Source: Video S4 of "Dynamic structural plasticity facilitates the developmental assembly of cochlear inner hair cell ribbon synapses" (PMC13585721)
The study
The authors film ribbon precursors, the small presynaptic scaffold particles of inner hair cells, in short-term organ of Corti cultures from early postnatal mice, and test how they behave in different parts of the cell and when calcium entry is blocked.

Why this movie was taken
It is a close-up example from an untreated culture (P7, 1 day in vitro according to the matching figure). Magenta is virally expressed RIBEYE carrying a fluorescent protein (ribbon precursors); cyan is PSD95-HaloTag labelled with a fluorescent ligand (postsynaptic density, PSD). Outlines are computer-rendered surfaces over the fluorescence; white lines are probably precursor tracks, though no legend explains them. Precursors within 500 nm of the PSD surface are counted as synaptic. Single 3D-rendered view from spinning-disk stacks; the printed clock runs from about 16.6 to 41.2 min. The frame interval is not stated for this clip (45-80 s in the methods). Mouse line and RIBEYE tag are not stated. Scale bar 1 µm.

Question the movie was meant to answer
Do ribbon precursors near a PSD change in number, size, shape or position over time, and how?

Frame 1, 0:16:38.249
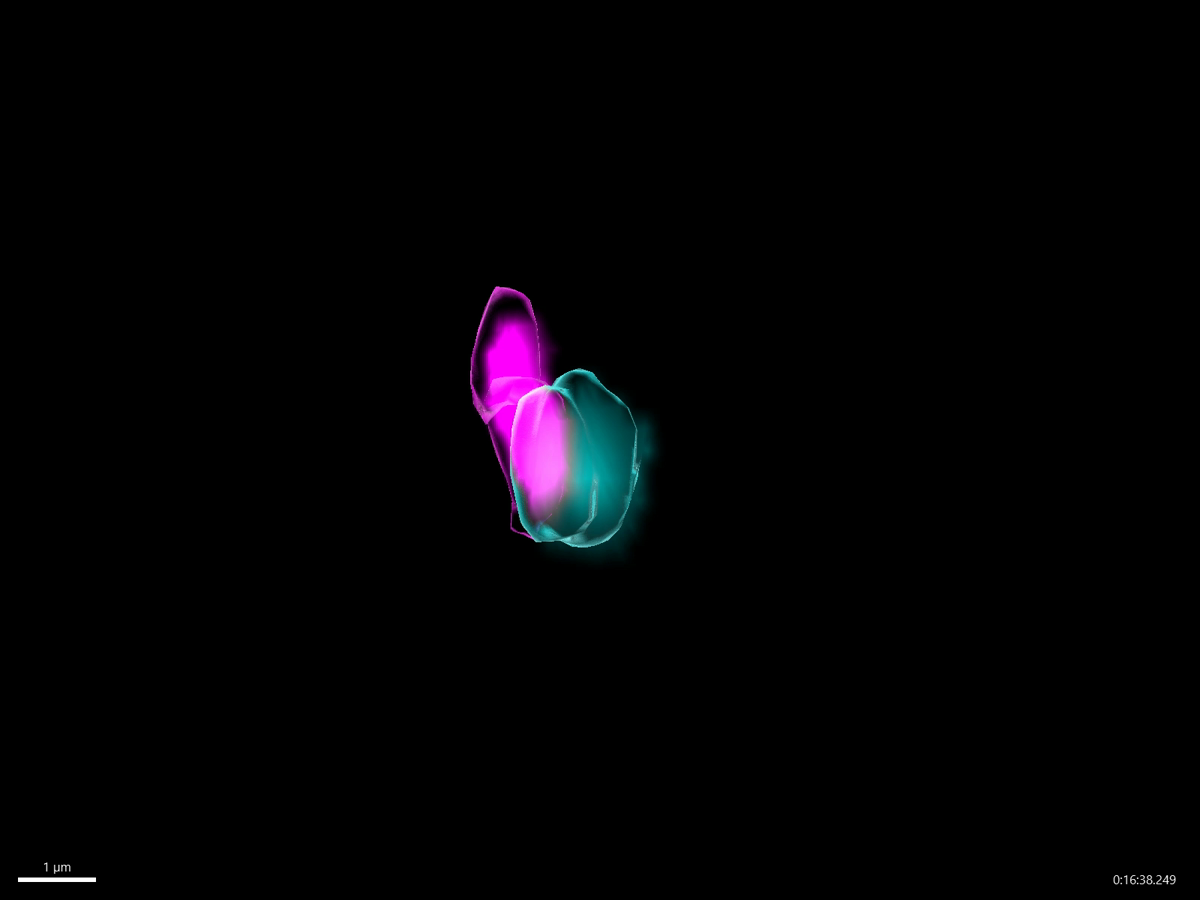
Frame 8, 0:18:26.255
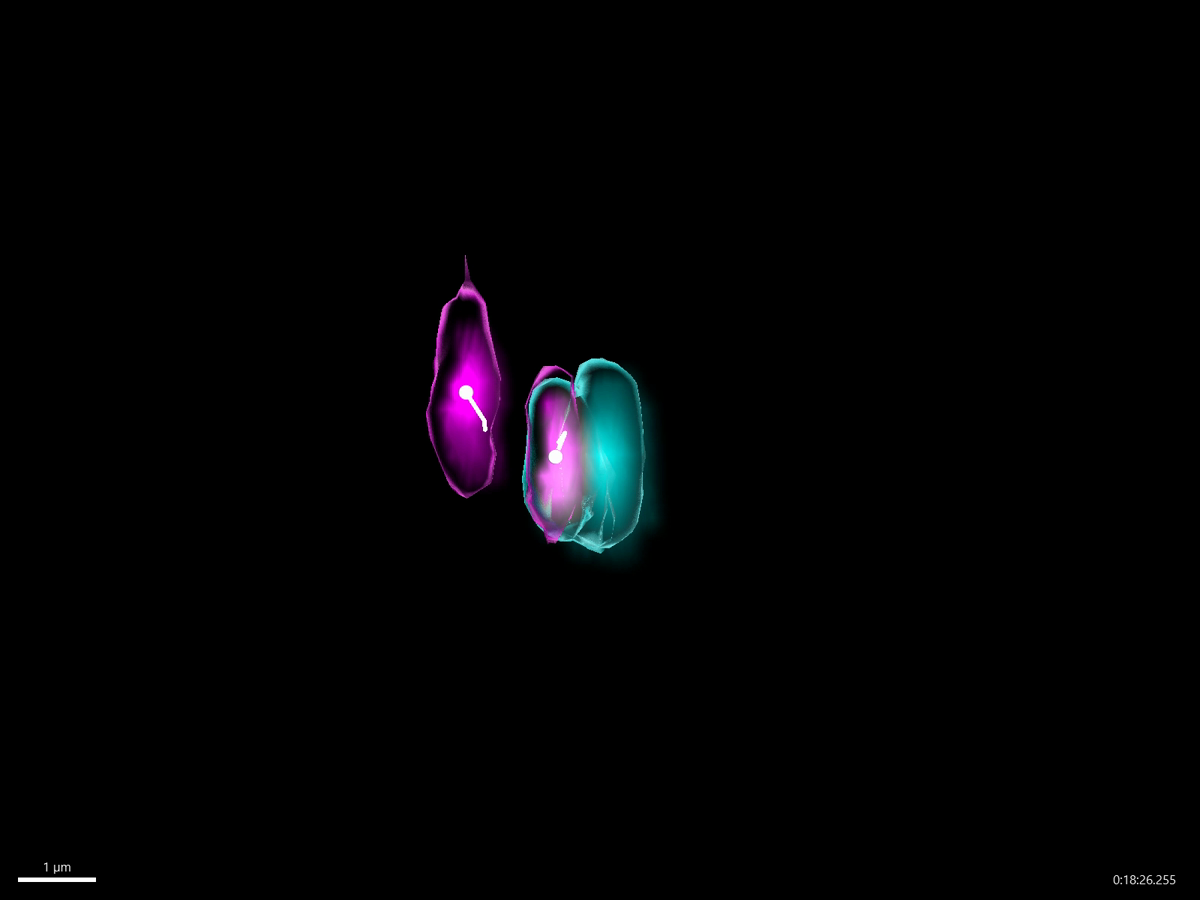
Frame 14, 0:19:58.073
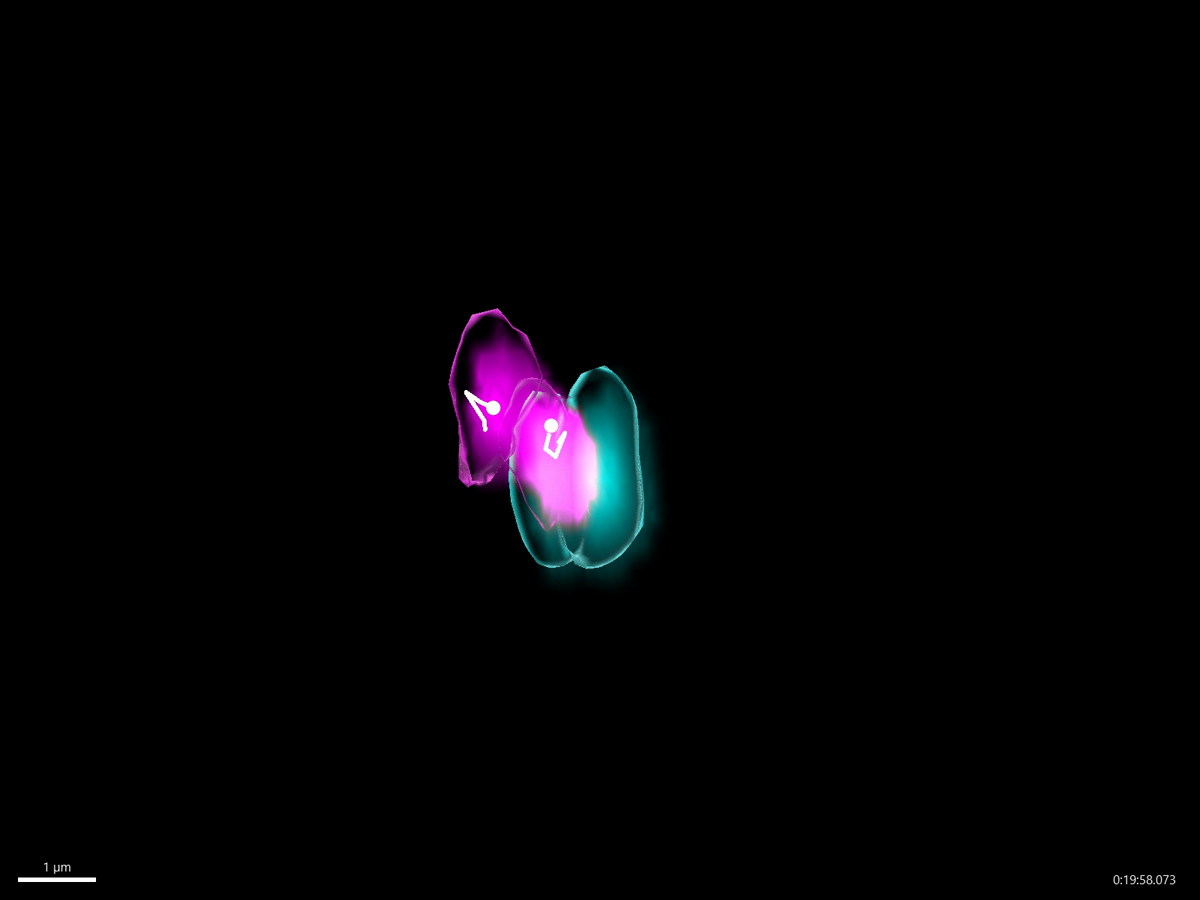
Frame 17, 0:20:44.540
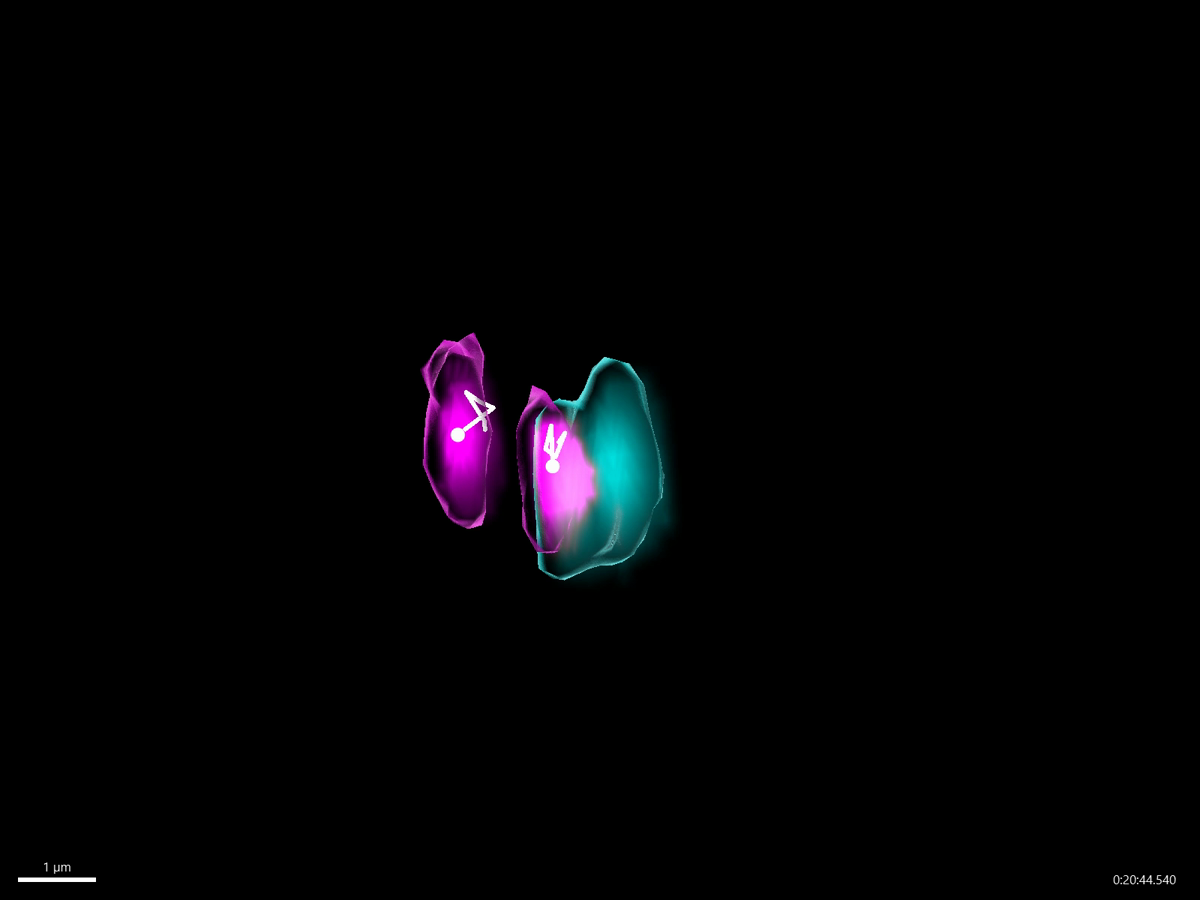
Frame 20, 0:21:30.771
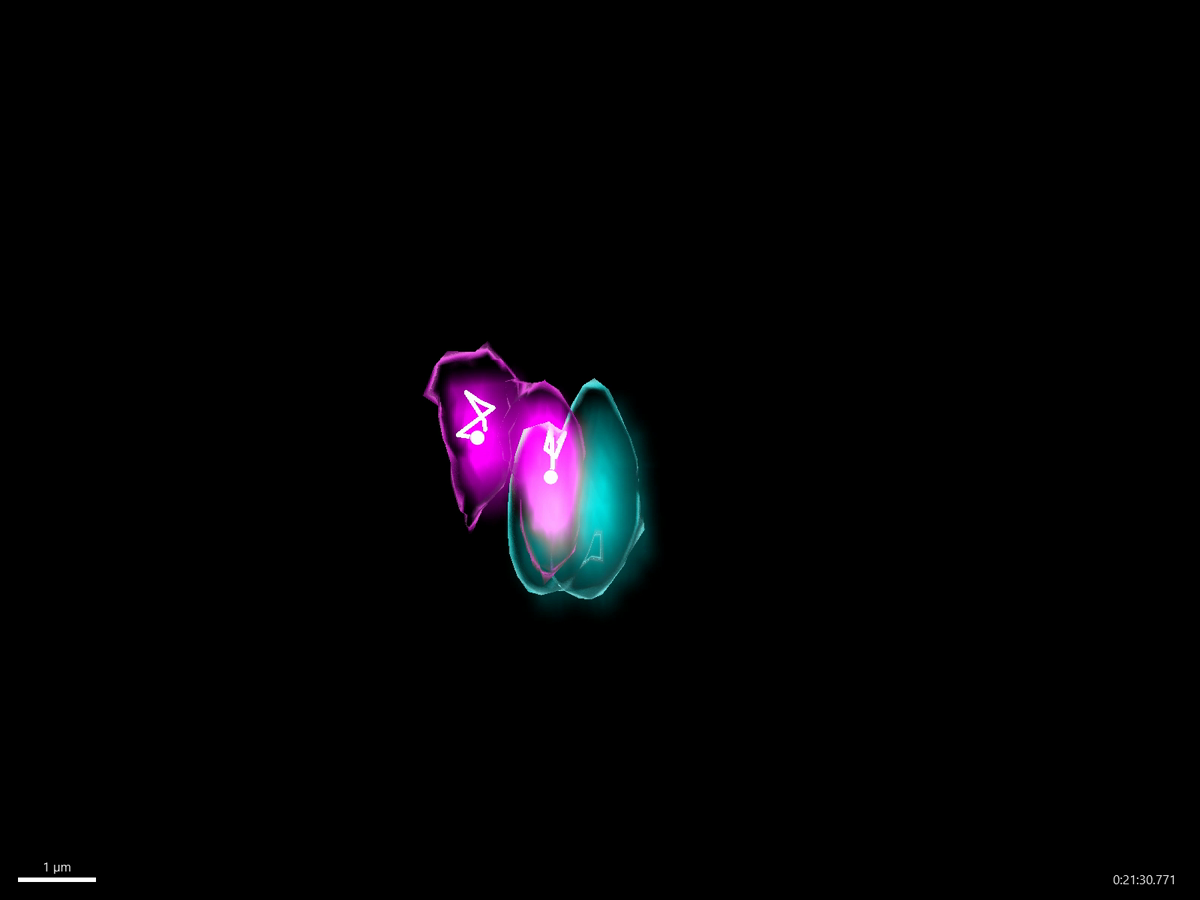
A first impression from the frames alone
Several touch-and-part encounters precede the one that lasts. Frames show the RIBEYE signals or outlines touching at frames 1, 14 and 20, with a faint bridge near 42, each followed by a clear gap, and a lasting union only after 57. If the contacts are real, touching is not sufficient for fusion. A threshold set by orientation, surface-bound vesicles, maturation or a local signal is inference. Closer approach may matter: the last encounter had the smallest centre spacing of those measured in the notes.

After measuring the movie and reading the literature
Synapse scaffold particles seem to touch, part, merge
In one young mouse hair cell, two particles of synapse-building material looked joined and then separate in three encounters over about ten minutes before staying together, but blur and image processing leave open whether they physically touched.

Tests that would settle this cannot be run here: raw unmasked 3D stacks, faster imaging and two-colour labelling. The new blur test came out partly against contact, and Figure 3G of the paper, which plots this event, could not be opened.

Inner hair cell synapses grow by merging small RIBEYE particles. This movie was released as an example of one merger. Had the pair already met and parted?

What is seen: the file holds 33 distinct stacks about 46 s apart. In Video S5, the same event without outlines, the red level separating the two bodies is 110-250 in main frames 11, 14, 20, 42 and 54, against 5-40 in the other 12 pre-union stacks; from 57 they are one. So in one pair, 3 encounters (11+14, 20, 42) each ended in a gap before 1 lasting union, which followed 54 directly. Frame 1 looks joined but is outside S5.

What is not established is touching. Re-adding the separated bodies at the observed spacing never reaches the bridge (0 of 60 trials), nor with 1.3-fold gain (0 of 60); with 0.13 µm extra blur it does once (1 of 60). But 0.26 µm blur reaches it in 39 of 60 and twofold gain in 20 of 60. Magenta is zero outside each body, as if masked, so haze could appear when surfaces merge and vanish when they split. Bridged stacks are 28% brighter. In the main movie's own rendering bridged and unbridged levels overlap.

The repeat is weak. In Video S9 a splitting pair re-bridges three times, but overlap alone can reach the level at two of these; only frame 90 exceeds it (0 of 9 templates). The single ribbon of S7 stays one body in 20 of 21 stacks, and the exception splits at 110, equal to main frame 54.

The reader's inference, that touching is not sufficient for fusion, was conditional on real contact and so cannot be decided. A brief join could also be fusion followed by fission. Thresholds, orientation, vesicles and calcium are untested. The distance argument fails: the smallest spacing (0.62 µm) is the union itself, and 1.06 µm was unbridged while 1.08 µm was bridged.

The paper reports consecutive fission and re-fusion in synaptic tracks and warns that transient events may be missed. The nearest paper, from the same group, already asks whether fusions are transient, reversible interactions. What is left as new is a single count, three apparent partings before one union, worth repeating on raw stacks from many pairs.

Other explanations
1) Surface-mask switching plus blur (about 30%). When segmented surfaces merge, haze between bodies shows; when they split it is hidden. For: zero background outside bodies; joined stacks, including after the union, are brighter; 0.26 µm blur reaches the bridge in 39 of 60 trials and would also put hidden haze in gap stacks. Against: needs blur well above 0.13 µm (1 of 60).

2) Depth separation, overlapping only in projection (about 10%). For: single fixed view. Against: overlap as displayed gives lower bridges, 0 of 60. Not excluded.

3) Focus, gain or within-stack motion smear (about 10%). For: magenta 28% brighter when bridged, r = 0.66 with the bead; gain 2.0 reaches 20 of 60. Against: neighbouring PSD unchanged.

4) Fusion then fission each time: a sub-case of the best explanation. One colour cannot judge mixing; the two tracks stay separate until after 54.

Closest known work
Nearest, opened in parts: PMC11042220 (Voorn 2024 preprint), same cells, frequent fusion and fission; asks whether 'fusions' 'rather reflect a transient and reversible interaction, for example via tethering of the same SVs'. New here: only a count, 3 apparent partings before 1 lasting union, in one pair.

PMC13585721 (source, opened in parts): repeated fission and re-fusion; no analysis of contacts that fail.

PMC12286606 (Hussain 2025, zebrafish, opened in parts): fusion counted only if bodies stay unresolved to the end or at least 5 min; passages read do not report shorter contacts.

PMC5547071 (Graydon 2017, abstract only): RIBEYE exchanges within a ribbon in about 1 min; no touch-and-part.

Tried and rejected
Encoded frames as time points: three copies per stack. Outlines as evidence of touching: replaced by S5. My earlier claim that blur was largely excluded: withdrawn after a check (0.26 µm blur reaches 39 of 60). My earlier use of S9 as a clear repeat: weakened, 1 of 3 re-bridgings exceeds overlap. Spacing as predictor: fails in projection (1.06 µm unbridged, 1.08 µm bridged). Dot detection wrong at frames 26 and 60, not used. Material transfer in brief contacts: sums too noisy and saturated. Figure 3 unavailable.

